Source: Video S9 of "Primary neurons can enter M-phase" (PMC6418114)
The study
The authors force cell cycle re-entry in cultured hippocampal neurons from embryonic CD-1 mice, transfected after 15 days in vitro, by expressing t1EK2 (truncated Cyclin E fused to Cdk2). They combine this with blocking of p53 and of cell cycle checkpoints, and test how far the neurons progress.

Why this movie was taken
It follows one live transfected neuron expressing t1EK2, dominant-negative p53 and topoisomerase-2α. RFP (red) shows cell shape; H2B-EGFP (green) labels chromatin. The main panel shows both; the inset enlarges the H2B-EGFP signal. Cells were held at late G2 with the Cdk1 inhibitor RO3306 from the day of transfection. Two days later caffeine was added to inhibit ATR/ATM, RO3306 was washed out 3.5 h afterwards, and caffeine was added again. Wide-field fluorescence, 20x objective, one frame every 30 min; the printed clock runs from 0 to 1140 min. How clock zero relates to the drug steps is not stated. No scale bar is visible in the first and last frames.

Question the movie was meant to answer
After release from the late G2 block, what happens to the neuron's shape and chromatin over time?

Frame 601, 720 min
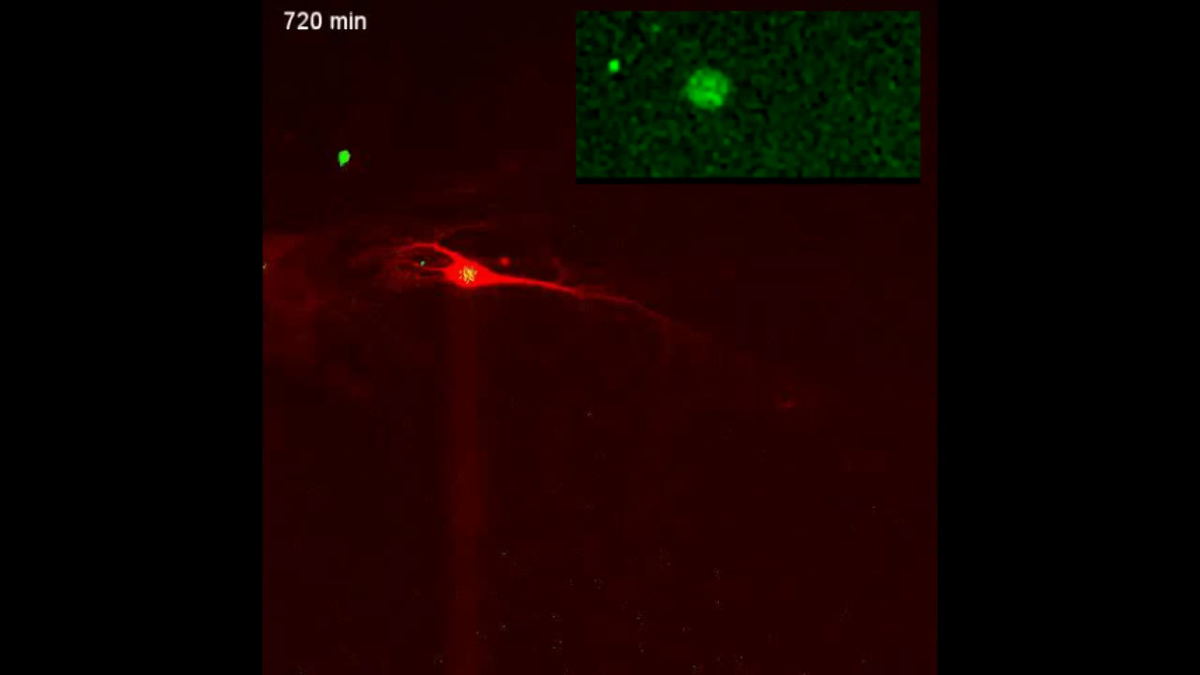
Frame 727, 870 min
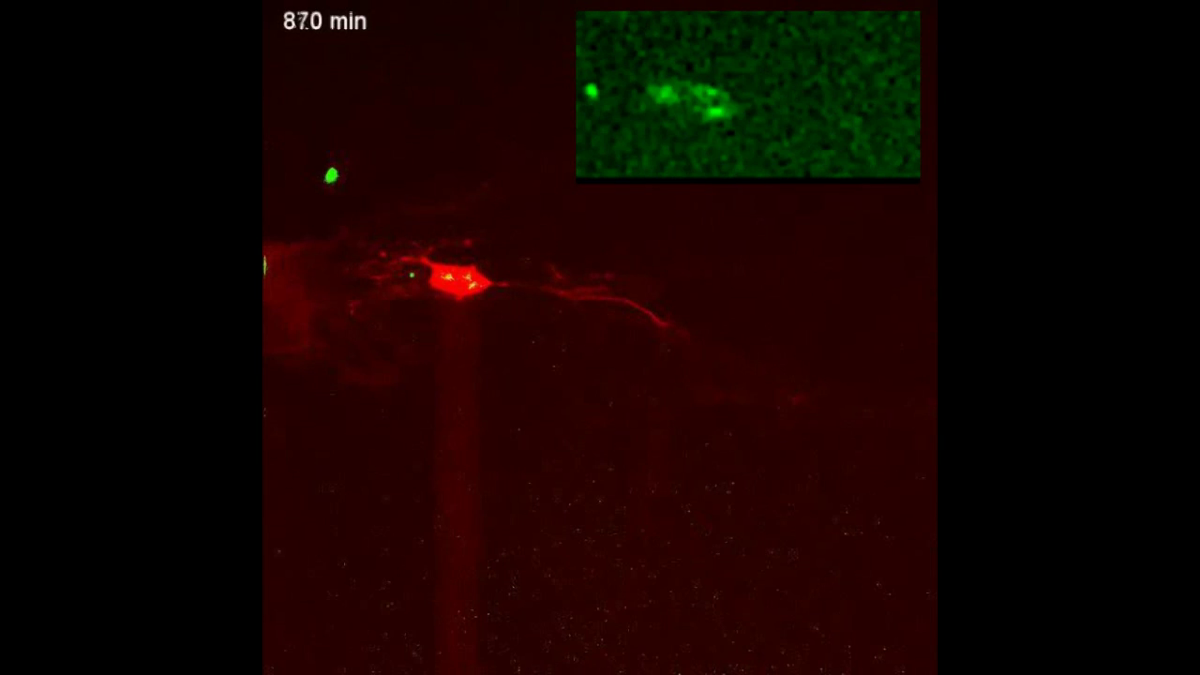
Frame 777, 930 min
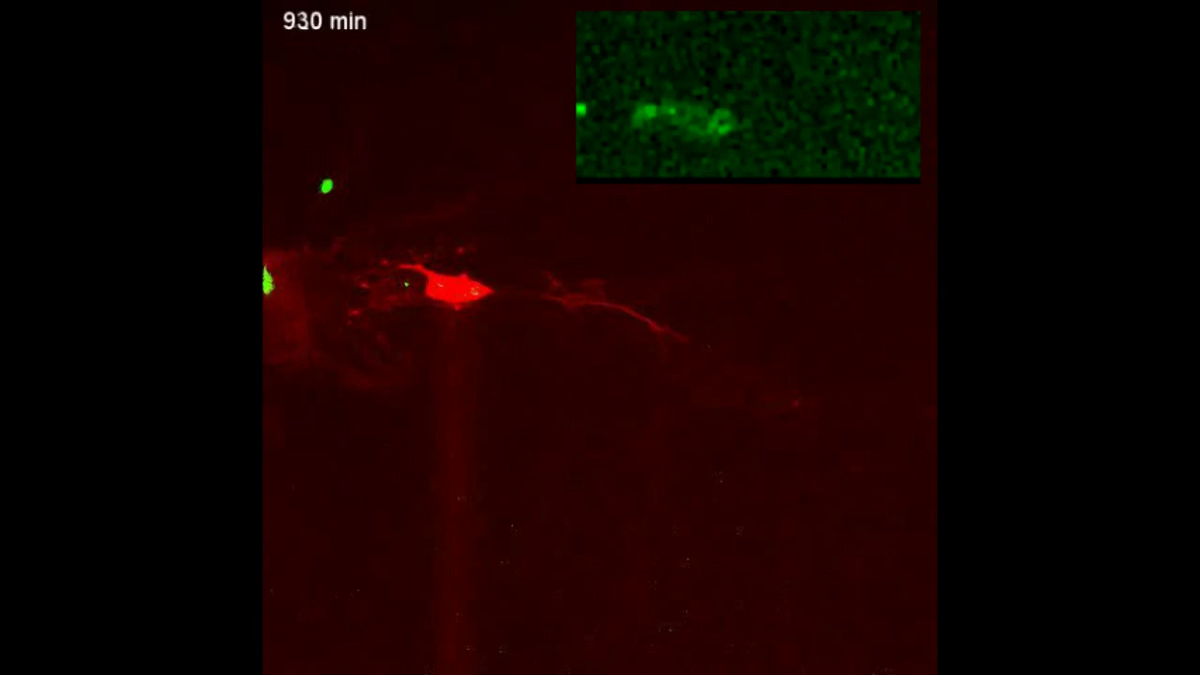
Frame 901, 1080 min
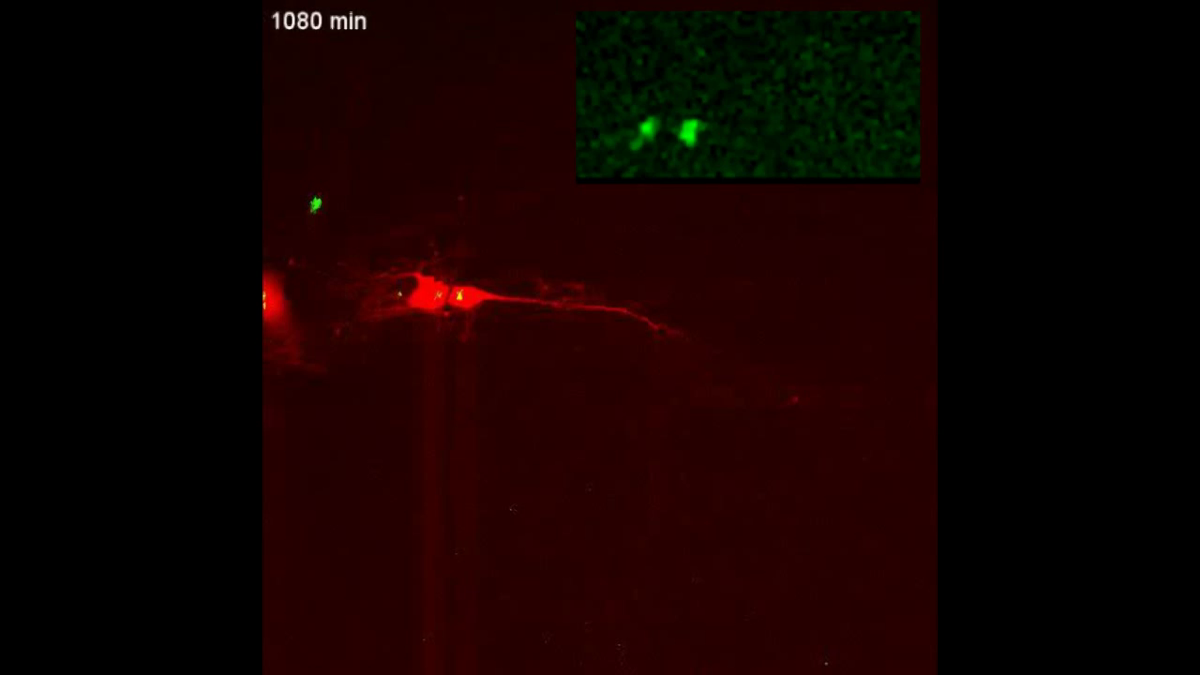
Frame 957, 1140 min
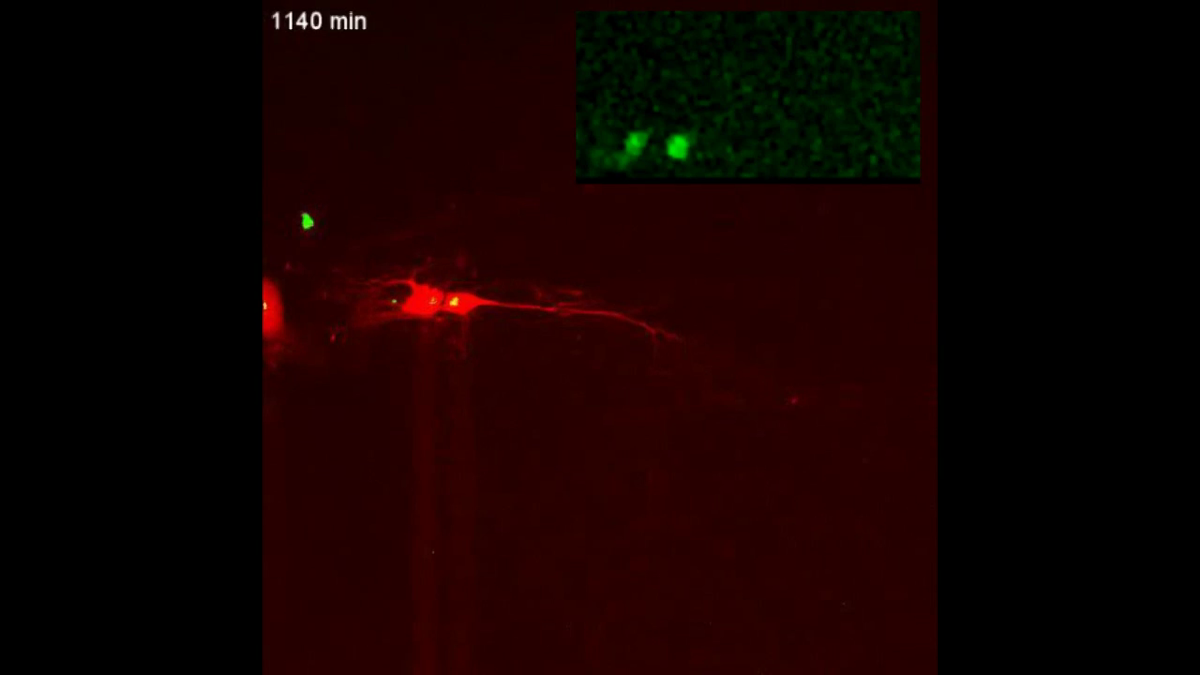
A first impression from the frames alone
The long process empties at its base during mitosis, then refills and straightens after the soma splits. Seen: from 750 to 780 min the base of the process becomes almost invisible as the soma becomes a compact oval, while the middle segment stays and looks thicker, with a distinct end. A connecting line returns with the cleft at 960 to 990 min and is thick and taut by 1080 min. Established: some dividing cells with long processes, such as radial glia, keep a thinned process through mitosis. Inference: rounding pressure or local microtubule loss may move cytoplasm out of the base, partly into the soma and perhaps outward, with a thin membrane or microtubule core guiding refilling. Mature cultured neurons were not expected to use such reversible emptying.

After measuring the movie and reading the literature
Neuron process empties during division, then refills
In two filmed neurons forced into cell division, the part of the main branch next to the cell body lost nearly all its fluorescent filling while the outer part stayed in place, and hours later it partly filled in again along the same line.

What could not be tested comes first: no membrane or tubulin label and no z-stack exist, so continuity of the emptied stretch, the destination of its cytoplasm and the cause are all open.

A neuron forced to divide must round up while its process is anchored far away. In S9, as chromatin condenses and the soma becomes an oval, red signal at the base of the process falls from 1351 to 136 units between 720 and 780 min, about 90%. It stays low until 930 min and returns with the cleft, to about 40% of its earlier level. A faint line above a control strip is present through most of the gap, but at 900 min only 58% of columns show it and the middle third is at background. Soma and outer process remain sharp, so defocus and bleaching are poor explanations.

The first reader was right on emptying and return. The middle is flat or falling; only the part further out brightens, 1.4 to 2.2 times. 'Straightens' is not borne out: deviation from a chord is 7-12 px before and 11-13 px after.

Across the movies, loss near the soma occurs in 5 of 5 cells filmed entering M-phase (measured in 3), and not in the one interphase cell. Refill is seen in only 2 of 5. In S6 the main dendrite empties within one step, strands its fork, and refills on the same line after about 13 h; the ratio to a neighbouring axon goes from 3.4 to 0.05-0.24, to 0.54 before a brightness jump and 1.5-1.8 after it. That axon's own upward drift exaggerates the fall, but the raw signal falls about 90% as well. S3 right, treated with MG132, and S5, which dies, do not refill; S8 is uncertain.

I read this as reversible emptying (85%), with a retained tether likely (70%). Full retraction or severing with regrowth is the main rival (20%).

The source paper states that M-phase entry is usually accompanied by loss of dendritic RFP and suggests thinning or retraction; Fig. 5c shows gap and return in this very cell without comment. I did not view Fig. 6 or Supplementary Fig. S2 as images. The nearest other paper shows radial glia thinning their fibre almost to invisibility in mitosis while keeping it. What is left as new is the in-place return in two forced neurons: a new case of a known kind, moderately interesting.

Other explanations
1. Severing, or full retraction, with regrowth along a guide (20%). For: signal at noise at some time points in S9 and S6; 30 min sampling could miss a fast tip. Against: a residual line at 6 of 7 time points from 750 to 930 min (77% of columns or more), no visible growth tip, same path.

2. The base left focus (5%). Against: soma and outer segment stay sharp, the wide window does not recover the light, and S6 repeats it beside a visible neighbouring axon. No z-stack exists to exclude it.

3. Bleaching or display scaling (2% in S9). Against: background steady at 31-35 while base and outer part move in opposite directions. It does inflate the S6 refill.

4. Early degeneration (8%). For: S5 beads and dies, and S3 right never recovers in the movie. Against for S9 and S6: both refill.

5. Stretching as the soma moves left (explains part): about 80 px of movement before mitosis with slow dimming from 1774 to 1351, but the 720-780 min fall is abrupt.

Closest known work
PMC6418114 (source, opened): same neurons; loss of dendritic RFP at M-phase and possible thinning stated; refilling of the same process shown in Fig. 5c but not stated in the text found.

PMC5290330 (nearest other paper; passages opened): radial glial basal fibres thin in M-phase, sometimes nearly undetectable except for varicosities, yet stay attached; neuroepithelial cells fully retract and regrow with a growth cone. Same: near-invisible thinning with a retained fibre. Different: progenitors, not forced 15-DIV neurons.

PMC7619237 (passages opened): elongated endothelial and neural crest cells divide without retracting processes. Different: no emptying, not neurons.

PMC3510051 (abstract only): fly R8 neurons forced into mitosis become binucleate with axonal defects; no refilling in the abstract.

Left as new: the in-place return of a forced neuron's process, in 2 cells.

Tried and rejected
Straightening or tautness: no change in chord deviation. Middle-segment thickening: flat or falling; only the part further out gains, and it later declines. Defocus: wide-window sums do not restore the base. Global brightness: steady in S9; a jump in S6, so a neighbour-axon ratio was used, though that axon also drifts. S8 as a dividing repeat: lower processes fade and some return, but dim with changing background, so not counted as refill. S7 starts already in M-phase. Mass balance abandoned: soma clipped and its mask splits at 960 and 1080 min.

